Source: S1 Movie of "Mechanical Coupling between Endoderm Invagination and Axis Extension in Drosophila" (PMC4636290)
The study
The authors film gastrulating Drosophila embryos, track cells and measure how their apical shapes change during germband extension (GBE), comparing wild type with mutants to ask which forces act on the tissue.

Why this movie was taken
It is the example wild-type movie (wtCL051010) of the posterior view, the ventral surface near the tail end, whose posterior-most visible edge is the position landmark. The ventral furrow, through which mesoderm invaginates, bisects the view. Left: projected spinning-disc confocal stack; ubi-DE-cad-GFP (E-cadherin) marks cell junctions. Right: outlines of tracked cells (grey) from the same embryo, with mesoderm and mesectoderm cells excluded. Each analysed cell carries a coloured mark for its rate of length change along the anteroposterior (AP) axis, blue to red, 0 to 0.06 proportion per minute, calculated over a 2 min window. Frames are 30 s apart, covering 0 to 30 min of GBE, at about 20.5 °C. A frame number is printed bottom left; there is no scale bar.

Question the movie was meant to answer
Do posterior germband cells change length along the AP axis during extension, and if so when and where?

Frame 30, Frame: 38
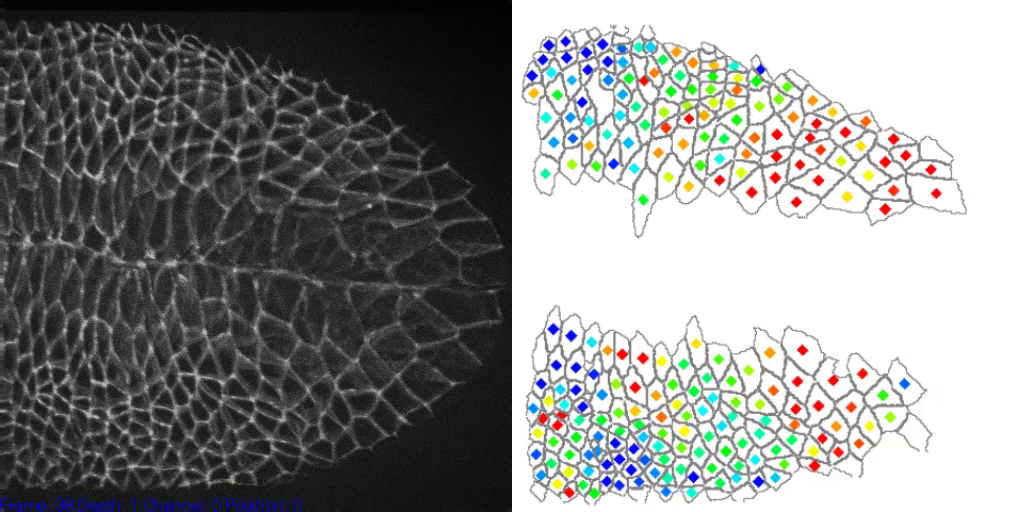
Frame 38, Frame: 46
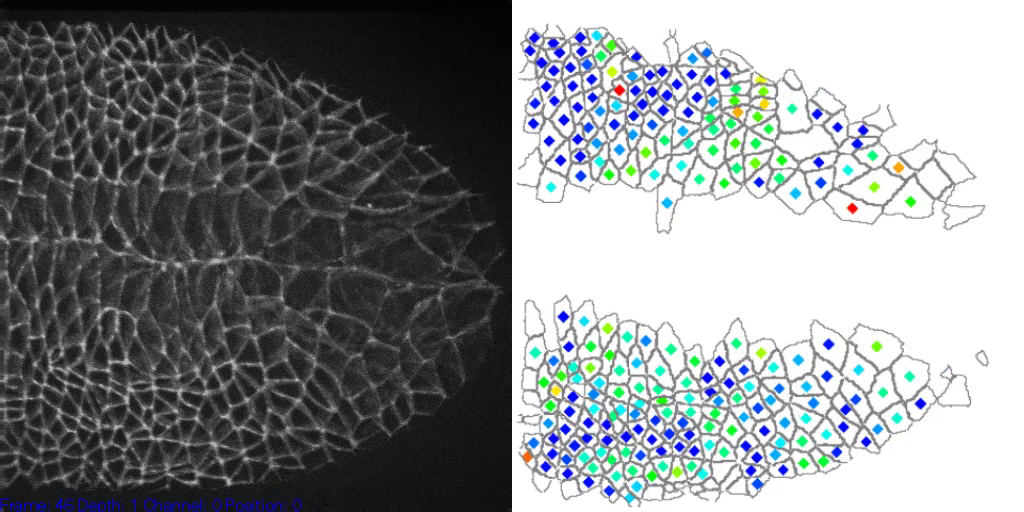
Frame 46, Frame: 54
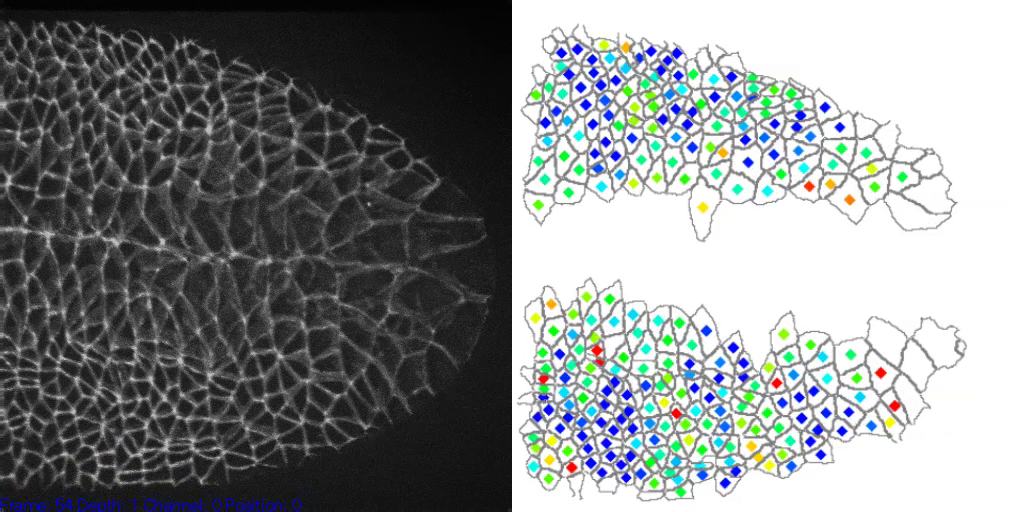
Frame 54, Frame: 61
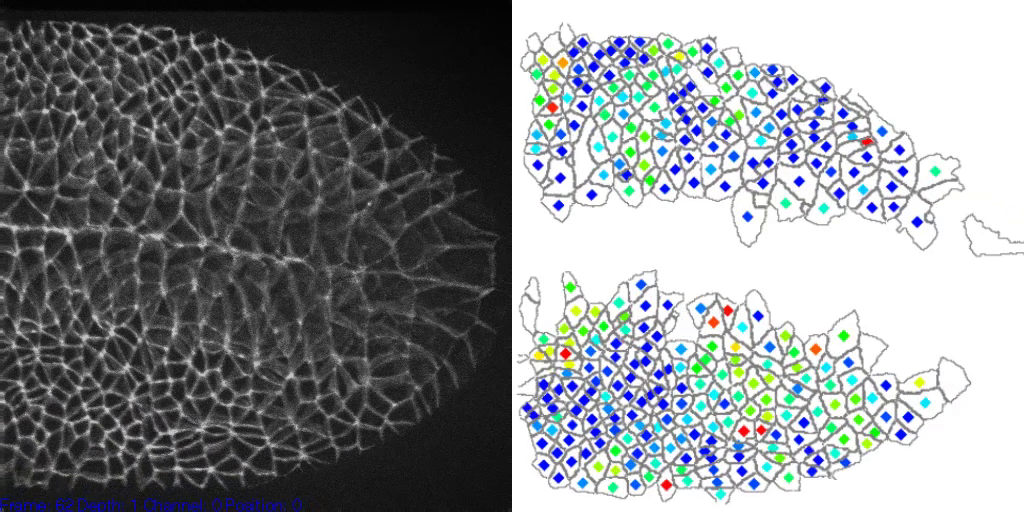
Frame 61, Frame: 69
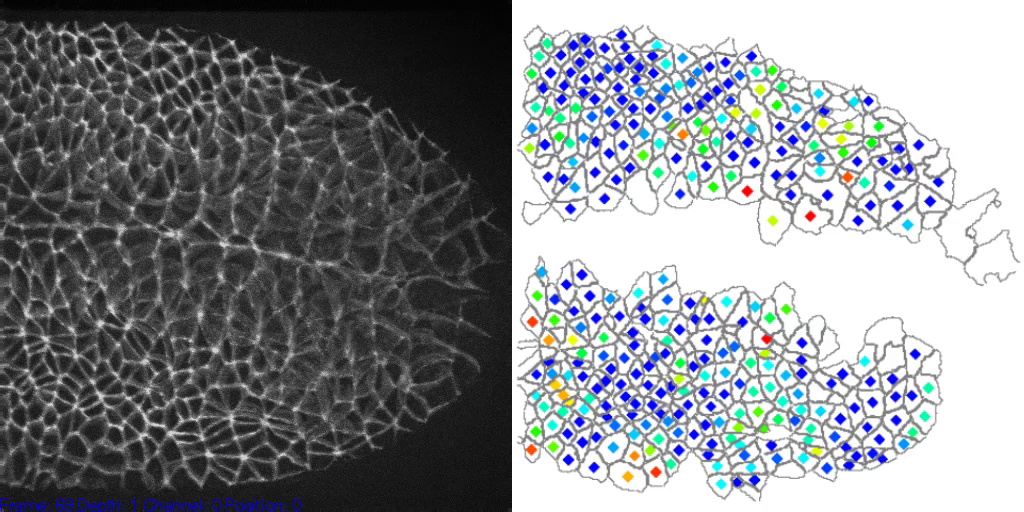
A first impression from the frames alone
Midline cells change from tall and thin to short and broad while staying in a row, so they may extend mainly by shape change. Seen: at frames 26-31 the cells beside the seam are narrow along AP and long along DV. By frames 52-61 the anterior ones are roughly half as tall, clearly wider along AP, and still form an orderly file along the seam. The untracked strip between the two analysed flanks narrows over the same period. Inference: next to an ectoderm whose late extension exceeds its cell lengthening (so is probably intercalating), this row may keep pace mostly by single-cell shape change. That would be two modes of extension side by side in one tissue. Earlier work describes mesectoderm elongating along AP. The contrast with neighbours in the same embryo is not measured here, because these cells were excluded from tracking.

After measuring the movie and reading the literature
Fly midline cells widen as the seam lengthens
In one fly embryo, three of four cells outlined by hand beside the closed belly seam went from tall and thin to roughly round over 11 to 15 minutes, by about enough to match the local lengthening of the body; whether they differ sharply from the cells next to them could not be shown.

When the mesoderm folds inside the fly embryo, the cells left on either side meet along a ventral seam. The source study measured the flanking ectoderm and excluded the midline row. The first reader saw excluded cells change from tall and thin to short and broad while staying in a row, and suggested that this row extends by shape change beside ectoderm that rearranges.

Two tests needed for that suggestion remain open. Neighbour exchange along the row could be followed for only one cell. Rearrangement in the ectoderm is inferred: contact loss rose only from 4.0% over one frame to 7.4% over eight, little above segmentation noise.

The shape change is there. Of four seam cells outlined by hand, three lengthened 1.5 to 2 fold along the body axis and shrank to 0.52-0.65 of their height, ending nearly round. It survives random 4-pixel errors in the outlines, though the margins are only about two standard deviations for axial length. The fourth cell grew and shrank back. The change is anterior: the whole row stretched by only ln 0.20.

One cell kept both row neighbours from frame 34 to 60. A three-cell interval stretched by ln 0.45, or about 0.30 over two cells if a faint wall is placed differently. Extra small contacts appear there in mid-interval, so exchange in the row is not excluded.

Ectoderm in the same window stretched as tissue by ln 0.29-0.36, its cells by 0.06-0.20. The same measurement recovered strong lengthening in early posterior cells. But the contrast is not shown to be sharp. Nearest the seam, above it, cells lengthened by 0.29 +/- 0.19 against tissue 0.33, falling to about zero far away; below the seam there was no clear trend.

The likeliest cause is ordinary. Invaginating mesoderm stretches its neighbours dorsoventrally and they then shorten again. Cells nearest the pull would be stretched and recover most, while carried along by extension. Ending round fits recovery. This cause is untested here. Tilted membranes add error to height; no followed cell divided.

No repeat is established: Kr embryos have persistent seam walls and a weak stretch, without outlined cells; twist and Kr;tsl lack a stable seam.

The nearest paper I opened, PMC11081494, describes stretch and recovery in ectoderm and also excludes the midline. Wang et al. 2017, not opened, may hold these shapes. What is left is a small record of three cells in one embryo: a new case of known behaviour.

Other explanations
(1) Tilted lateral membranes coming into view. Faint arcs from f46 blur lower edges; A's bright vertices and P's bright wall approach the seam gradually, and walls separate independently. Adds DV error; about 12% as the main cause.
(2) Cells leave or join the row and survivors widen. Against: cell A. For: small triangular contacts shrink onto the seam f30-46, wall counts reach 4, and T shrinks again. About 12%.
(3) Division or mitotic rounding: none seen in followed cells, but reported for this tissue. About 3%.
(4) Active midline-specific elongation or DV shortening: not separable here. About 8%.

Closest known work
Nearest opened: PMC11081494 (passages): ectoderm is stretched DV by mesoderm invagination, largely not in twist, then shrinks back; mesectoderm excluded; proposes that meeting mesectoderm cells could hold DV tension. Same: stretch then recovery. Different: ectoderm, not the midline row.
PMC4636290 (source, passages and figures opened): same for ectoderm; midline excluded.
PMC12951602 and PMC9262390 (passages opened): mesectoderm cells divide in an oriented way that relieves strain and aids elongation, citing Wang et al. 2017; no pre-division comparison with ectoderm in the passages read.
PMC10112930 (passages opened): cables at the ventral midline. PMC13060839 (passages opened): germband model, nothing on the mesectoderm in the passages read.
Not opened, not found in the open corpus: Wang et al. 2017, Development 144:1350, which may already report these shapes.
Left as new: a shape record of 3 midline cells before division, set beside tissue strain in the same embryo.

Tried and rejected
Direct ectoderm neighbour loss: 4.0% of contacts lost over 1 frame (105 of 2632, mostly segmentation noise), 5.1% over 4 frames (42 of 820), 7.4% over 8 frames (21 of 285). The small rise does not establish rearrangement, and pairs lost from tracking are not counted. Automatic seam-wall counting: unstable, 2-4. Automatic ridge tracking: some paths hop walls (above seam 57 to 96, 90 to 181 px), kept only as a whole-row estimate. Long ectoderm tracks: 16 of 3022 last 25 frames or more, so two-frame rates were used. First near-seam band attempt had 4 and 9 time steps; repeated with pooled cells, still with large errors and only 28 usable measurements at 20-80 px below.

